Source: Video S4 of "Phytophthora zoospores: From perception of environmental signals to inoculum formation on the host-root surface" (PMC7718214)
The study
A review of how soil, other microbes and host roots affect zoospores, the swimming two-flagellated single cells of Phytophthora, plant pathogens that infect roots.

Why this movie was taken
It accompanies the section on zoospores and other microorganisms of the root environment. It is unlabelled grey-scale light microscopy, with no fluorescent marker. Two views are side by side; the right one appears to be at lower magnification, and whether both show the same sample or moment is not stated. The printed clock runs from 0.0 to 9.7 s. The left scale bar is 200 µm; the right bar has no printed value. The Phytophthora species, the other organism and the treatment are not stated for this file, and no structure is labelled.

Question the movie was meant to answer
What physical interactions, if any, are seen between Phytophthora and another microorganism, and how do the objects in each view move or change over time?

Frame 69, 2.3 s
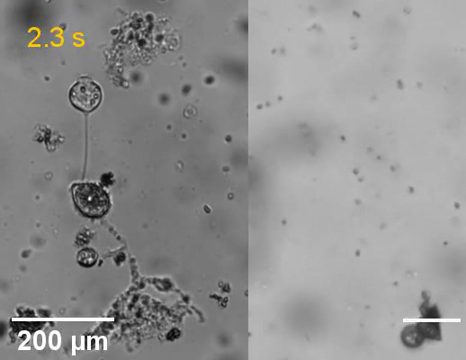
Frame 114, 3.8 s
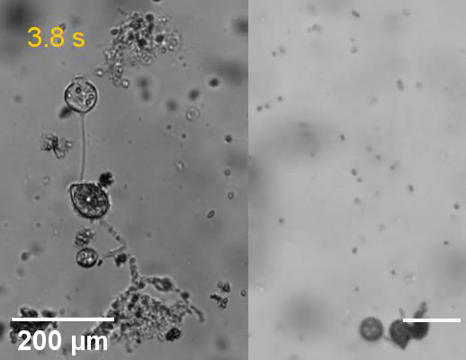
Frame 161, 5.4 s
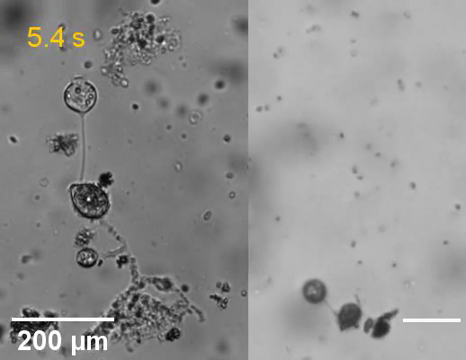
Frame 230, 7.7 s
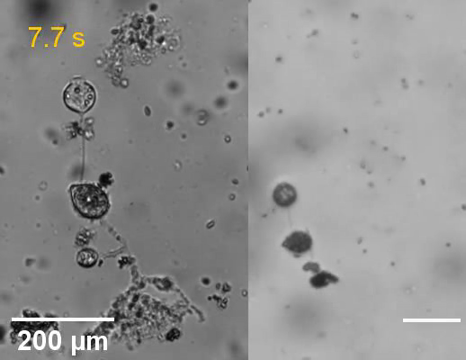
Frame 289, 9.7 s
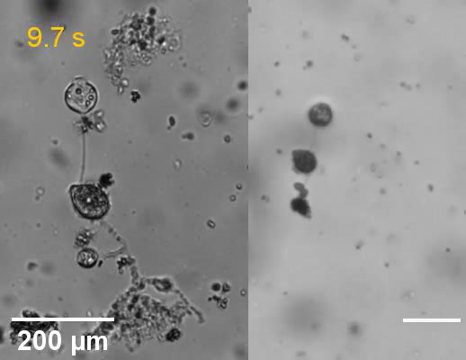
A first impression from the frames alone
A stalked cell, probably a peritrich ciliate, tows a sporangium-like body and a trailing fragment for at least 5 s. Seen: the round cell leads at a steady pace, and the pointed body and fragment follow its curve while distant specks barely move. Known: peritrichs usually relocate by leaving the stalk as a swimming telotroch, with the old holdfast left behind. Inference: this cell swims with its stalk still attached and drags its substrate. If the pointed body is a Phytophthora sporangium, a non-swimming inoculum source is being carried by another microbe, a different interaction from predation on zoospores. The body's identity is not shown, and the right scale bar has no printed value.

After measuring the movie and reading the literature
Stalked ciliate tows a likely Phytophthora sporangium
In one filmed case, a round stalked cell that looks like a bell-type ciliate swims with its stalk still fixed to a pointed body, probably a Phytophthora spore sac, and pulls it through the water; the review itself cites this video for spread of the pathogen by other microbes.

Untested first: nothing in this file labels the load, resolves or stops the cilia, or follows infection, and there is only one towing event.

That event is real. In the right view a round cell, a thin stalk, a pointed dense body and a lobed fragment move as one chain. Over frames 145-291 the head covers 207 px at 40-56 px/s while its course turns by about 90 degrees, and the load lags. The head is ahead of the body in 44 of 44 windows. Specks drift only 0.1-5.9 px/s in differing directions, so neither stage nor current carries the chain. The reader's start is late: travel begins between about frames 60 and 75, with the head first out of focus over the load. Part of the apparent lengthening is probably rotation into focus.

The specks test who does the work. If the head pulls and the load drags, water should come in along the axis and leave at the sides. The correlation with that pattern is 0.60-0.68 in six of six tracking settings; front specks move inward in 7 of 7 to 13 of 16 tracks. It is absent before travel, though that control has one front track. Against a clean picture: flow behind is weak, one distance band ahead shows no inflow, and the head travels 24 degrees off the stalk line, which a curving path may explain. Towing by the round cell is still much the best reading.

Identities are inferred. The left view shows a bell-shaped cell on an unbranched stalk fixed to a similar pointed body, with a beaded thread from its opposite end to a mat; that body stays put. The towed body has a point and, opposite it, a short spur. This fits a peritrich ciliate on a papillate sporangium, but debris or another cell is not excluded. Whether the load broke off during handling is unknown, and size is unknown because the right bar has no value.

A stalk-on tow differs from the usual account, in which Vorticella abandons its stalk and swims as a telotroch or Epistylis leaves stalks behind. It is mechanically unsurprising: a feeding ciliate with a loose anchor will move.

The source paper already makes the main point, citing Video S4 for 'the dissemination of Phytophthora propagules'. The text read names no ciliate and gives no speed or mechanism; no figure adds any. The other three movies show only zoospores. A 2011 paper that may be reference 47 could not be opened. What remains as new is a small mechanical detail from one event.

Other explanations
1. Stage drift or bulk flow, about 2%: against, specks move 0.1-5.9 px/s in differing directions versus about 45 px/s. 2. Something else moves the load (hidden swimmer, zoospores inside), about 3%: against, head ahead in 44 of 44 windows and front inflow; for, the head's course is 24 deg off the stalk line, though a curving path gives this too. 3. Pointed body is plant or mineral debris, a cyst or another protist, about 25%: against, shape, spur and left-view thread; for, no marker. 4. Rise of head-body distance is stalk re-extension rather than rotation into plane: cannot be separated; early defocus favours rotation for at least part. 5. Chain broken from a cultured mat during handling, so real but of little natural meaning: about 50%, no test possible here.

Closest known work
Nearest: PMC7718214, the source (opened), cites this very video for dissemination of Phytophthora propagules; left over is only the mechanics (stalk-on tow, puller-like flow), from one event. PMC10692603 (opened): related group; P. parasitica zoospores, Vorticella microstoma and Enterobacter mixed; sessile and swimming Vorticella, oral-cilia flow moving bacteria up to hundreds of µm away; no tow in passages read. PMC6189993 (opened in part): Vorticella swims as a stalkless telotroch with aboral cilia and feeds when tethered; a stalked swimmer with load not in passages read. PMC3389611 (opened in part): Epistylis leaves its stalk when the host dies. PMC13731103 (opened in part): V. microstoma telotrochs leaving cysts. PMC8044924 (abstract only): Vorticella natans motile, unlike most sessile peritrichs. Galiana et al. 2011, Appl Environ Microbiol (title only, in the references of PMC5434524; not opened) may be ref. 47; not verified.

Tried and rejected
Stage drift. Frame repetition as a source of false steadiness. Flow pattern as a linking artefact: six settings agree, but rear flow stays weak. Pre-travel control: no puller pattern, yet nearly no front tracks, so a weak control. Conversion to µm/s: right bar unlabelled; if it were also 200 µm the 26 px head would be about 91 µm against about 64 µm at left, so bars or cells differ. Start at frame 107: rejected for about frames 60-75. Other movies as controls: unsuitable. Literature searches found no ciliate towing an oomycete sporangium, but cover only titles and abstracts of open papers.

